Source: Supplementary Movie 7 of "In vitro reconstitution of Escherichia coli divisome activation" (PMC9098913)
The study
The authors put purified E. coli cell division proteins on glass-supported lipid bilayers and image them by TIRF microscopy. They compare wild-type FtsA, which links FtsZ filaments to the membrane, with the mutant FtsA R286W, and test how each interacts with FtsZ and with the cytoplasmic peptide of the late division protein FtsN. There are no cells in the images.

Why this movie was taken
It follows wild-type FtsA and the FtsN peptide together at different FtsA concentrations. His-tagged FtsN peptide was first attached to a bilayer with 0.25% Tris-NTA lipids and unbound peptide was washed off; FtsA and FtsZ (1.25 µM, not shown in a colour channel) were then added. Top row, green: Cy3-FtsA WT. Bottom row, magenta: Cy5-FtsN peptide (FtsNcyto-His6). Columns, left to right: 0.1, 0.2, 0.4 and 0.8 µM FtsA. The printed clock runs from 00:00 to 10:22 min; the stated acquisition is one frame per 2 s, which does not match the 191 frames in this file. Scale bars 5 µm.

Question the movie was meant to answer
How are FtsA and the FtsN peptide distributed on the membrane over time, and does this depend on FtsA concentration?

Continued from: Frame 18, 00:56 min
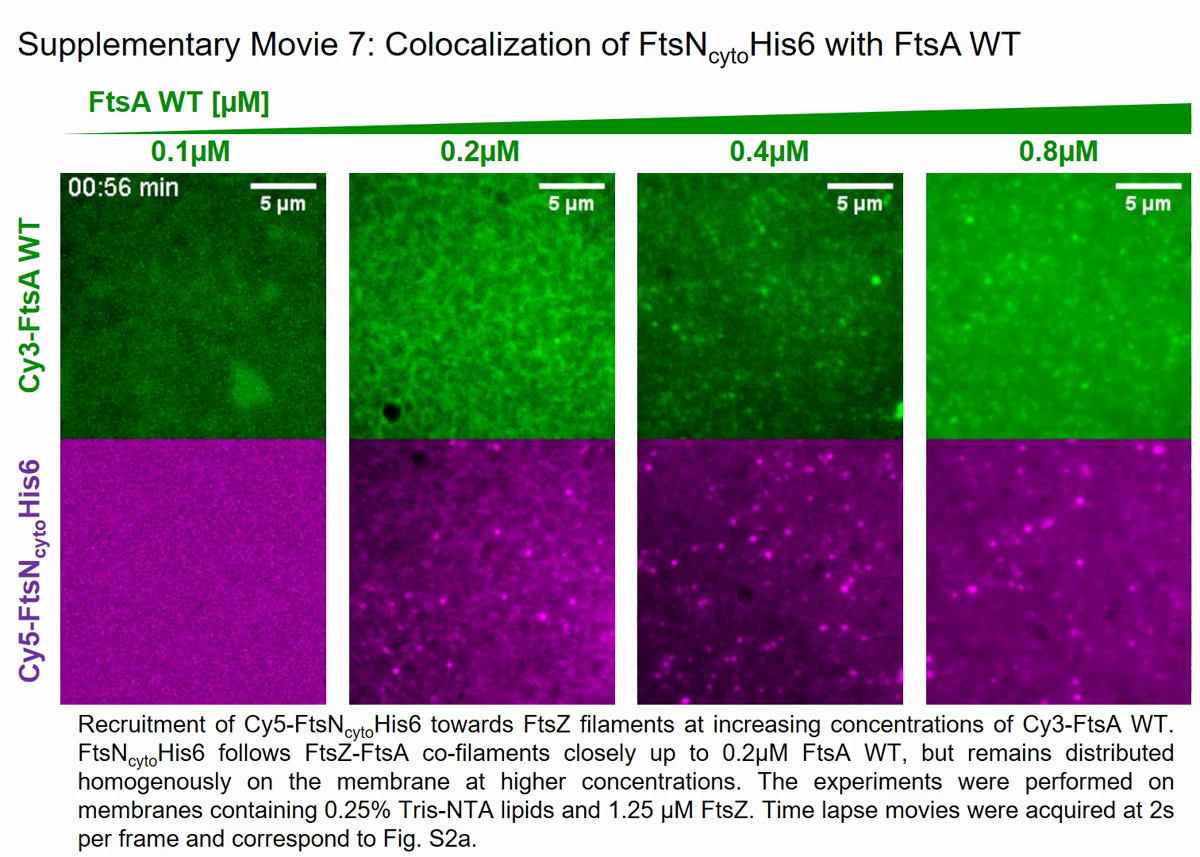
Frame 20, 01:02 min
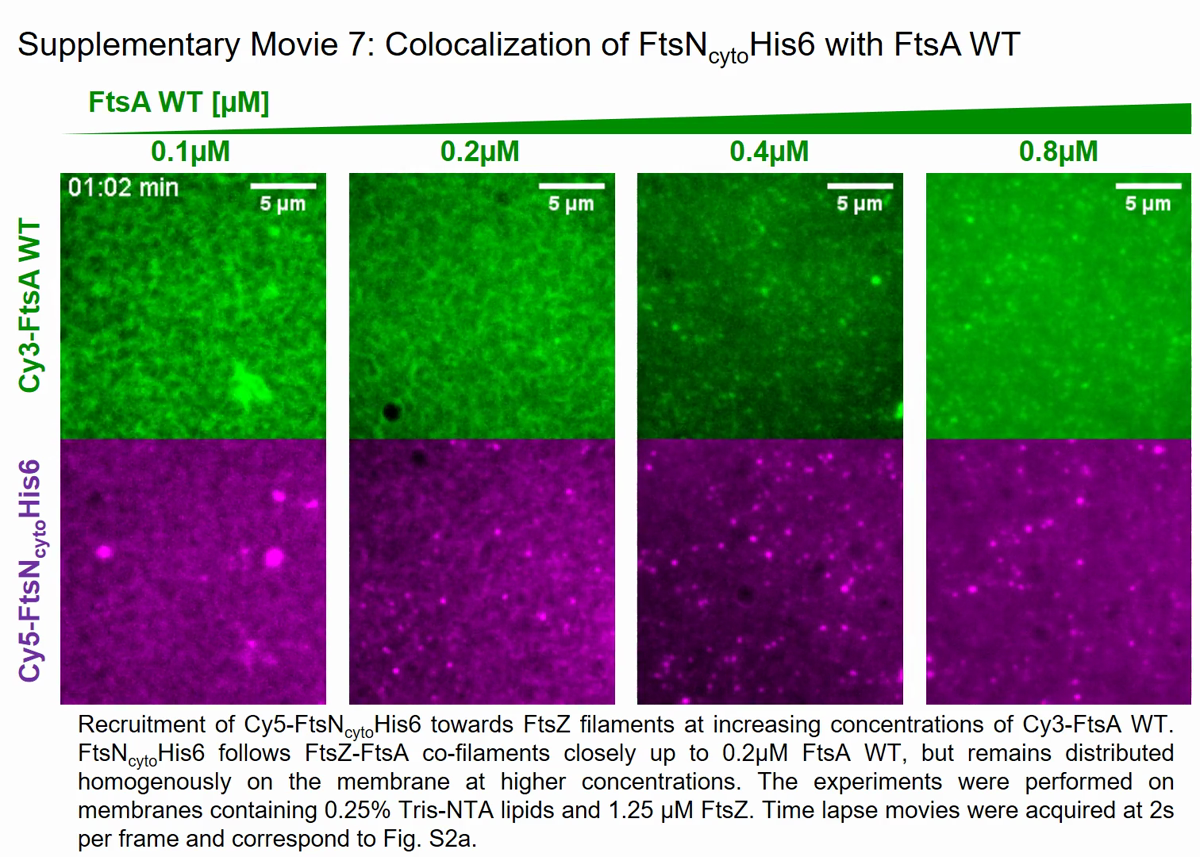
At 0.1 µM, FtsZ–FtsA co-filaments now appear to cover the bilayer, and the FtsN peptide already follows them. FtsA resolves within about 6 s from a haze into an irregular mesh of short strands and gaps, absent before the disturbance. Its large patch and the peptide's deposits reappear in their old arrangement, shifted together by about half a micrometre, so focus has returned and the mesh probably assembled unseen. The peptide layer looks only faintly textured, yet aligned with FtsA it matches the mesh closely (correlation 0.70, against 0.1 at mismatched times), as expected if diffusing peptide binds FtsA clustered along FtsZ.

The large FtsA patch keeps its peptide counterpart, and the brightest peptide deposits still overlie small FtsA patches. Being fixed, they fit mixed aggregates better than recruitment to filaments.

At 0.2 µM, the FtsA mesh rearranges locally, with some loops persisting, and its average brightness does not fall. The peptide continues to follow it. At 0.4 and 0.8 µM, FtsA still forms puncta without a network, and the peptide spots remain fixed.

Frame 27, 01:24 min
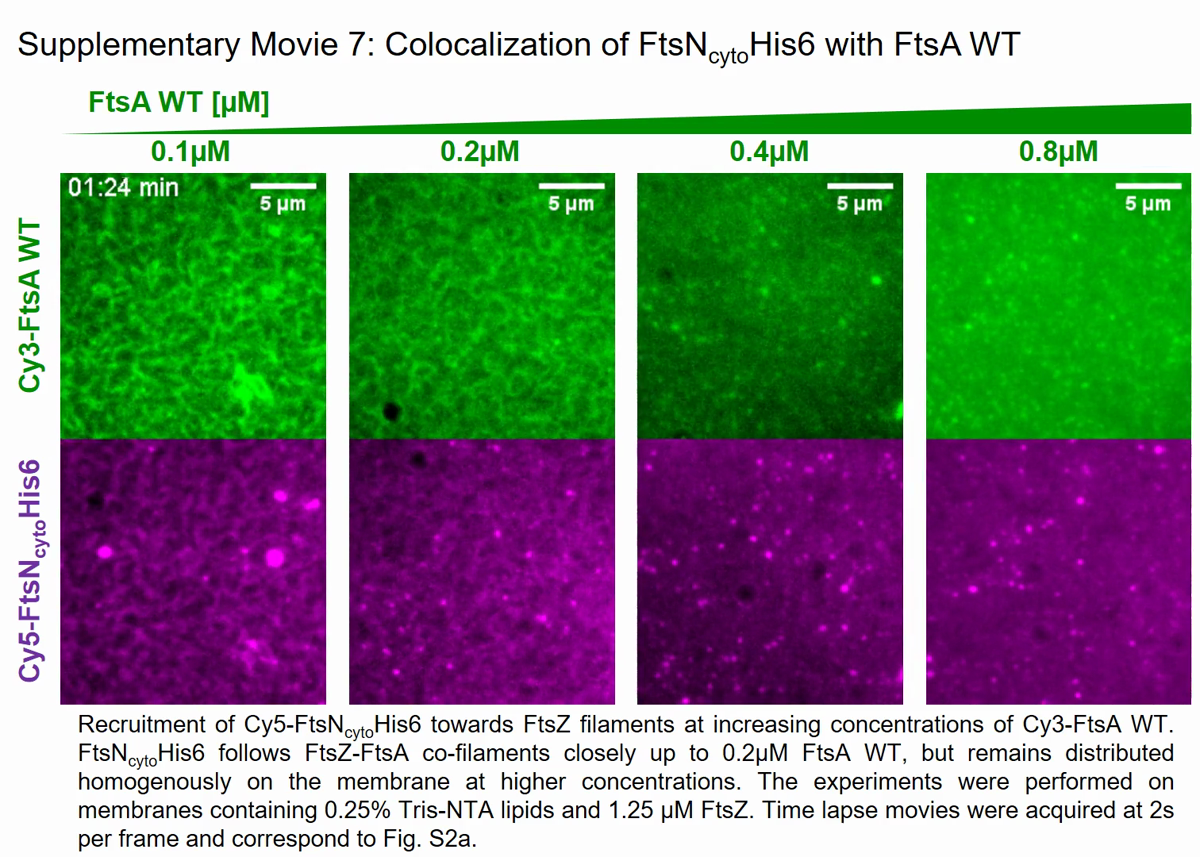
At 0.1 µM, FtsZ–FtsA co-filaments are organising into longer, thicker strands, and the FtsN peptide is gathered along them. FtsA's short mesh becomes curved, partly interconnected strands by about 72–84 s, probably through filament growth and lateral association. The peptide's even layer gives way to threads, most abruptly by 66 s, when returning focus probably explains part of the jump, and the threads keep lengthening afterwards while the fixed deposits stay sharp. Threads and strands coincide (correlation about 0.8), and their moment-to-moment changes coincide too (0.67), which fixed features cannot explain. Peptide probably diffuses in the bilayer and binds transiently to FtsA clustered along FtsZ; in other work the tail binds FtsA with only micromolar affinity (PMC7613929).

At 0.2 µM, FtsA strands become somewhat more distinct, and the peptide follows them slightly less tightly (0.7 and 0.56). At 0.4 and 0.8 µM, FtsA and peptide remain diffuse with fixed spots, sharing at most a trace of changing texture. FtsZ filaments need not be missing: in the paper's companion recordings, labelled FtsZ still forms a network at these FtsA levels. Abundant FtsA outside filaments may leave peptide binding sites everywhere, so none are concentrated.

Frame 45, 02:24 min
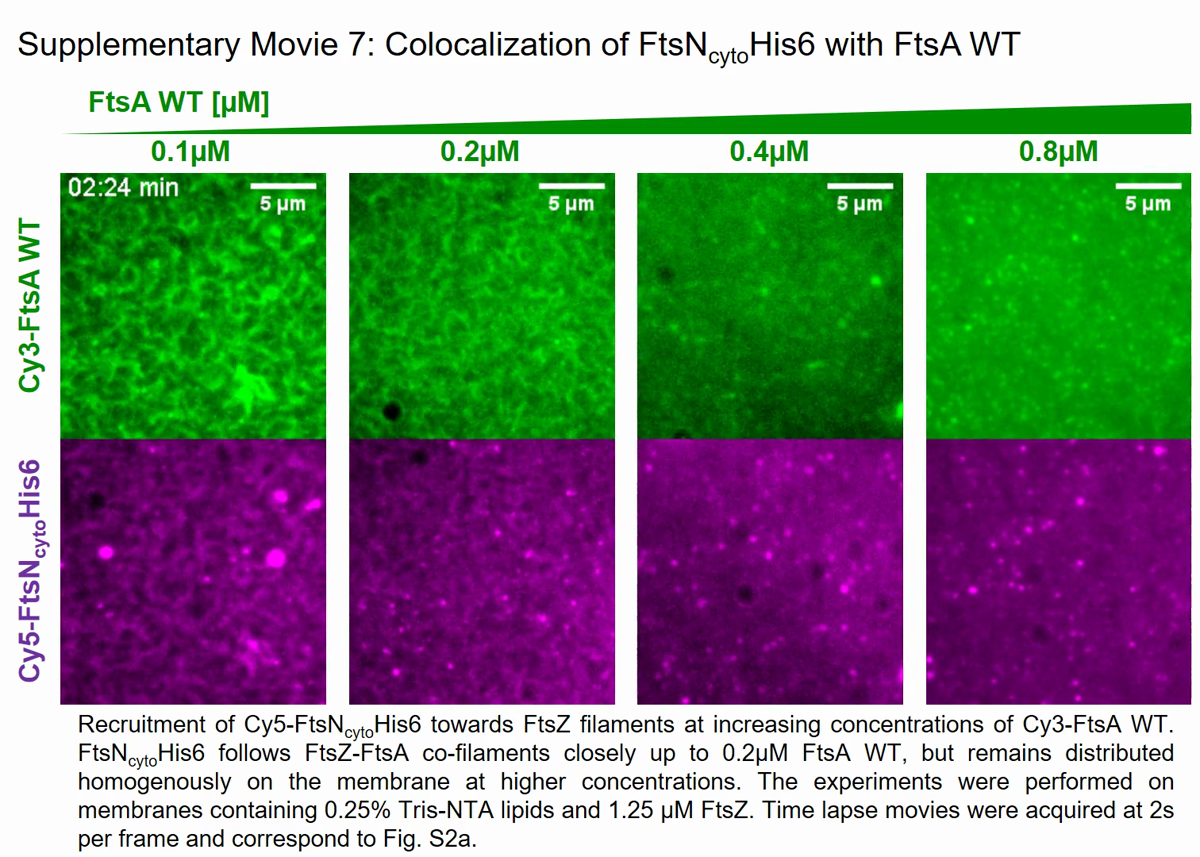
At 0.1 µM, FtsZ–FtsA co-filaments are largely rebuilt within a minute. FtsA's present strands only weakly resemble those at 01:24 (correlation 0.35), and they look slightly thicker and more curved with darker gaps, while the large patch and peptide deposits stay fixed. Filaments probably associate laterally as their subunits turn over, drawing FtsA out of the space between strands, although the deposits also look slightly broader, so blur accounts for part of the thickening. The peptide's threads have been rebuilt along with the strands and still coincide with them (0.8), so the peptide must bind reversibly.

At 0.2 µM, FtsA strands and small loops are also replaced as the mesh rearranges, and the peptide's fainter texture follows.

At 0.4 µM, a short FtsA streak emerges gradually in the second half of the interval, on a peptide spot that was already there. FtsA therefore seems to collect on an existing deposit rather than along a new FtsZ–FtsA bundle. The diffuse signal of both proteins brightens while their spots soften, most likely from focus. At 0.8 µM, both proteins stay diffuse with fixed spots. Peptide threads thus remain limited to the lower FtsA concentrations.

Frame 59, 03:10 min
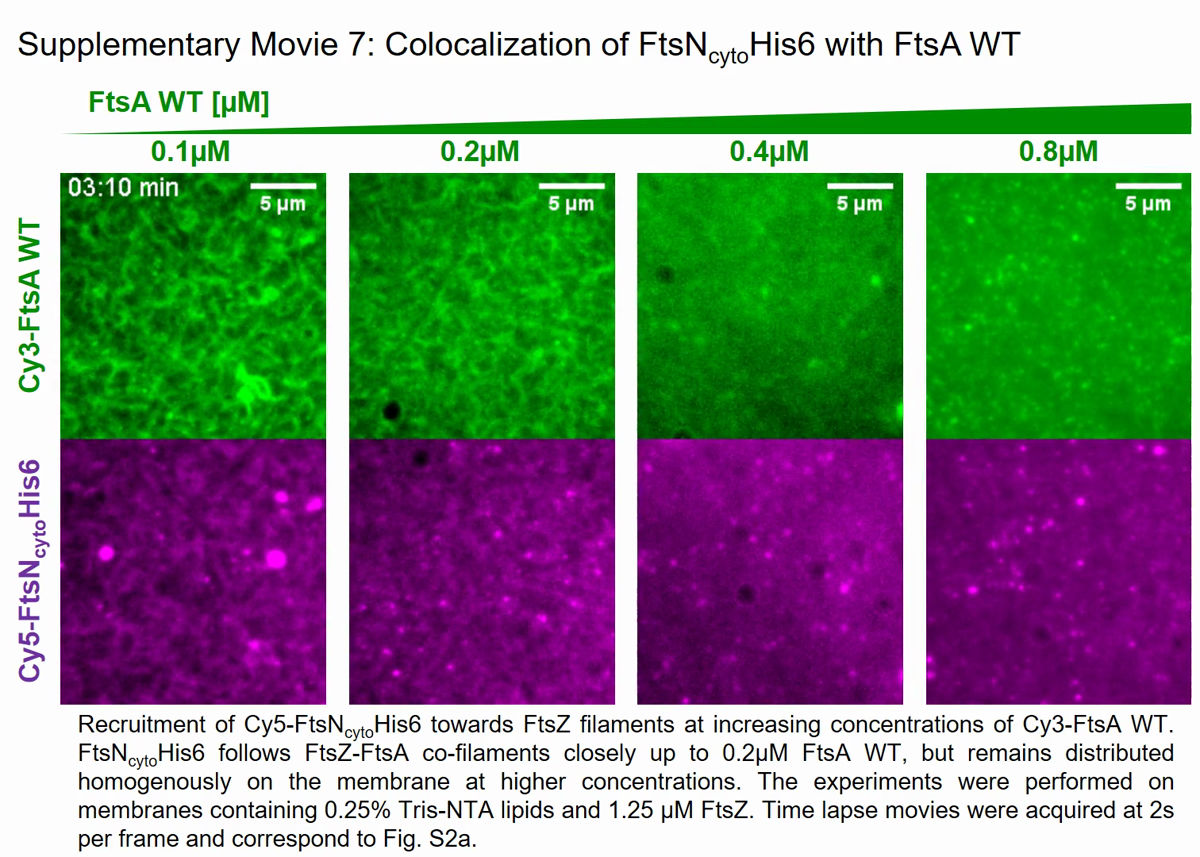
At 0.1 µM, FtsZ–FtsA co-filaments keep remodelling rather than simply thickening. Over these 46 s, FtsA's short, knotted strands give way to longer, more sweeping curves, and a ring-like loop over 1 µm wide becomes clear by about 02:54 and persists. Continued subunit turnover, filament curvature and lateral association probably drive this, although circulation cannot be followed. The mobile peptide changes its threads in step and forms a ring at the same place, so it is bound reversibly to filament-held FtsA rather than leaving a static imprint.

The large FtsA patch keeps the looped outline it had at the start, in both proteins, while the strands around it are replaced. It behaves as a fixed deposit or defect, not as part of the turning-over network.

At 0.2 µM, FtsA strands lengthen more modestly, and the peptide follows them at low contrast. At 0.4 µM, the short FtsA streak and the peptide spot beneath it soften together as haze grows in both channels, so this is probably loss of focus rather than a bundle breaking up. At 0.8 µM, both proteins remain diffuse with fixed spots.

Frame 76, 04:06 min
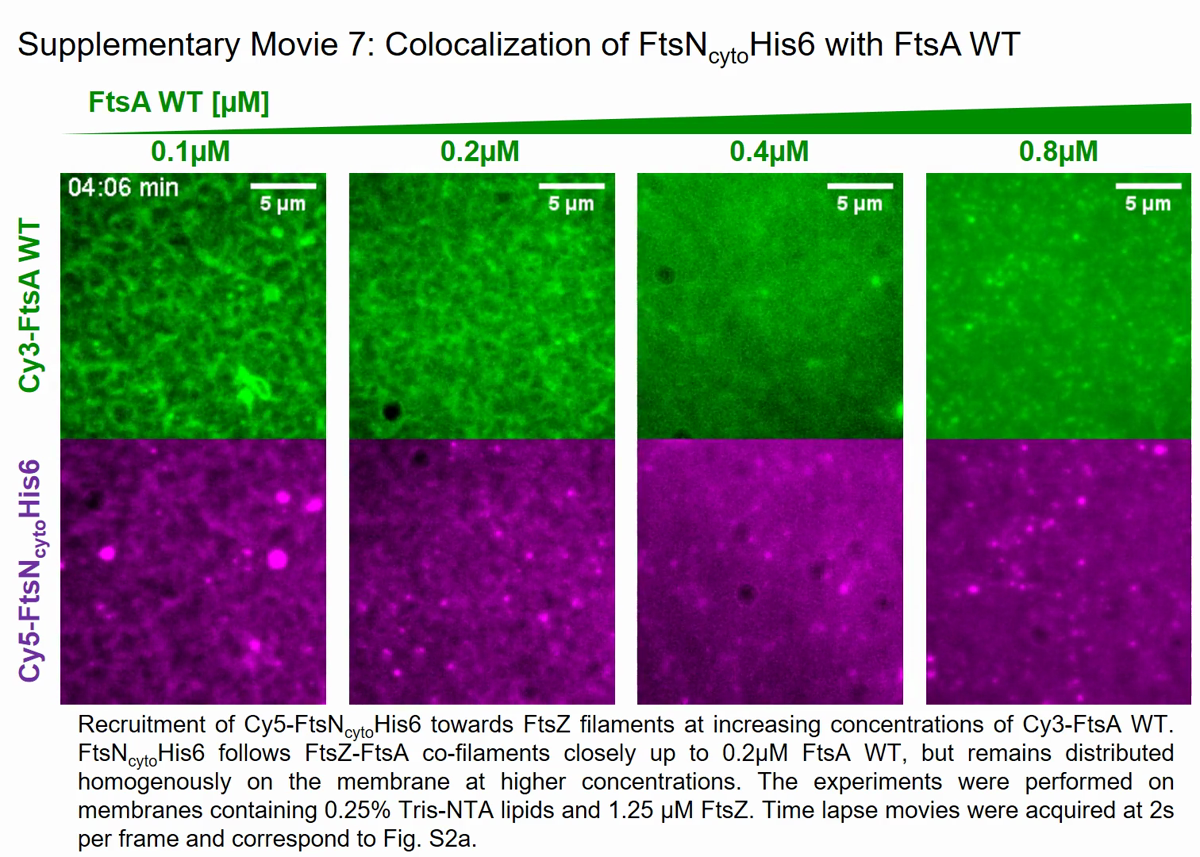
At 0.1 µM, FtsZ–FtsA co-filaments keep turning over without a lasting change in scale. Over these 56 s, FtsA's sweeping strands are replaced by thinner arcs and small loops about 1 µm across, plus a longer, straighter strand that is clear by the end. Filaments probably lose and add subunits and regroup, so bundling does not build steadily. The large FtsA patch keeps the same looped outline while its surroundings are rewritten, so any exchange there is slow or leaves its shape intact.

The peptide's threads change with the strands while its deposits stay fixed, and part of the new long strand carries a matching peptide line. This supports reversible binding to filament-held FtsA.

At 0.2 µM, FtsA also forms fine loops, with a similar peptide texture that still coincides with them (correlation about 0.6). At 0.8 µM both proteins remain diffuse with fixed spots. The 0.4 µM field is seen through growing haze, so only the absence of a strong network or peptide pattern can be stated there.

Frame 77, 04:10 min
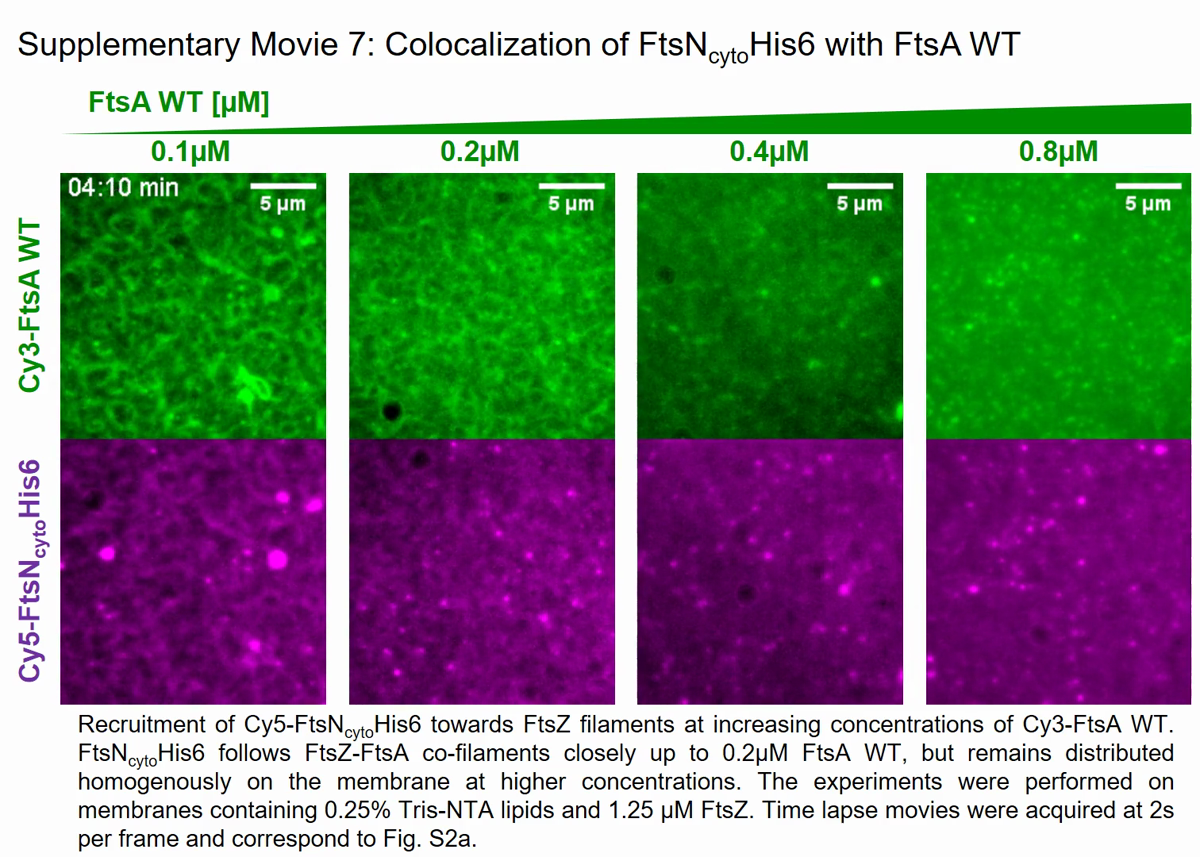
At 0.4 µM FtsA, the membrane has probably come back into focus rather than gained protein. Within 4 s, FtsA puncta and peptide spots sharpen together while the haze in both channels falls, and several spots resolve where blurred ones already lay.

The sharper view supports the same conclusion: FtsA forms small puncta and a few short, faint streaks, largely in the arrangement present from the start, but no connected network, and the peptide shows no threads. Most FtsA puncta sit on peptide spots, although the very brightest one has at most a weak partner. Such fixed, shared puncta fit mixed deposits better than FtsZ–FtsA filaments. At 0.8 µM, nothing changes.

At 0.1 and 0.2 µM, FtsA strands and loops rearrange only slightly, and the peptide keeps following them at both concentrations. Peptide patterning therefore still accompanies a visible FtsZ–FtsA network.

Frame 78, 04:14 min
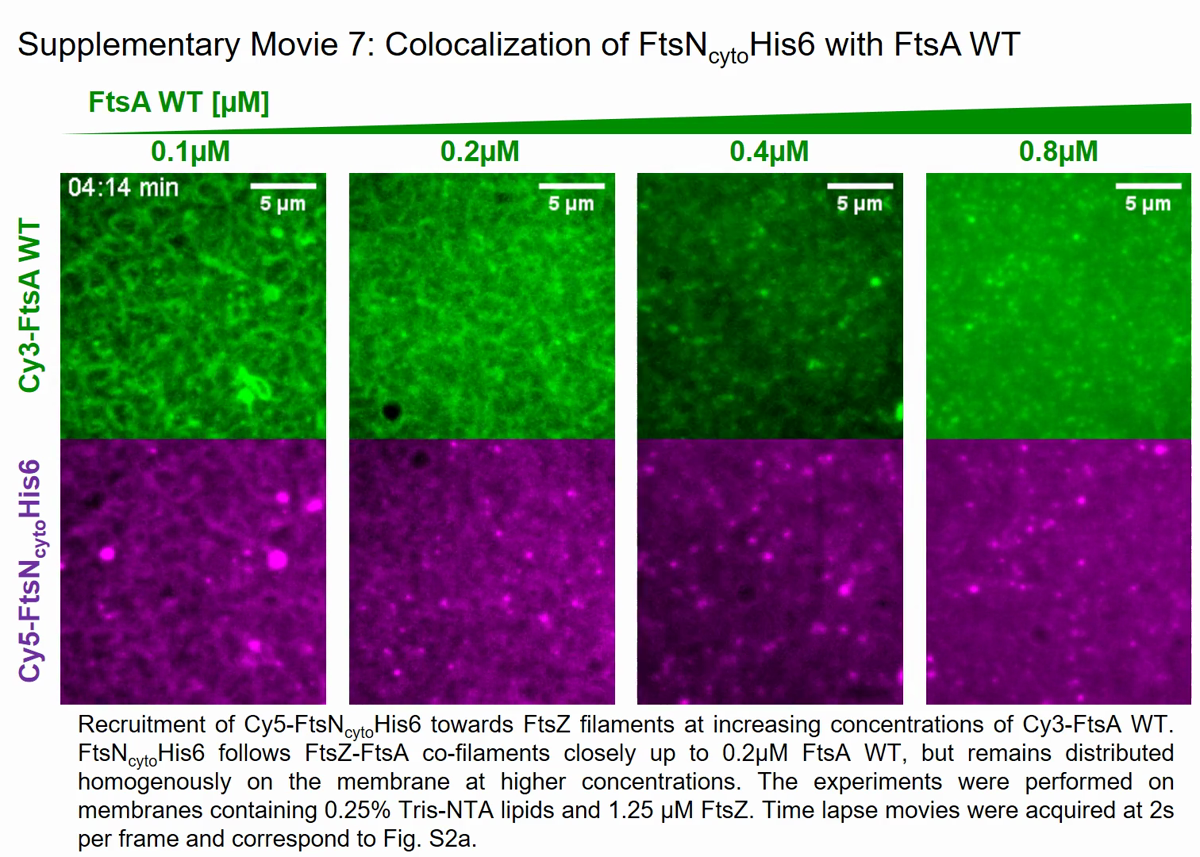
At 0.4 µM, FtsA and the peptide most likely stay put on the membrane while focus finishes recovering. Over these 4 s the haze falls in both channels together and the same spots stay in place, which would be an unlikely result of two proteins leaving by separate release routes. With the haze reduced, FtsA shows more small puncta and short streaks, in much the same arrangement as at 00:00, so they are long-lived deposits that were hidden rather than new filaments. The streak that built up around 02:24 is still there on its peptide spot and is now brighter. The puncta remain scattered rather than joined into a network, and the peptide between its fixed spots still forms no threads.

Part of the even FtsA signal at 0.4 µM was haze, although a real diffuse pool, able to bind peptide away from filaments, may remain.

At 0.2 µM, FtsA keeps its fine mesh with only slight local change, and the peptide continues to follow it. At 0.1 and 0.8 µM, neither protein visibly reorganises.

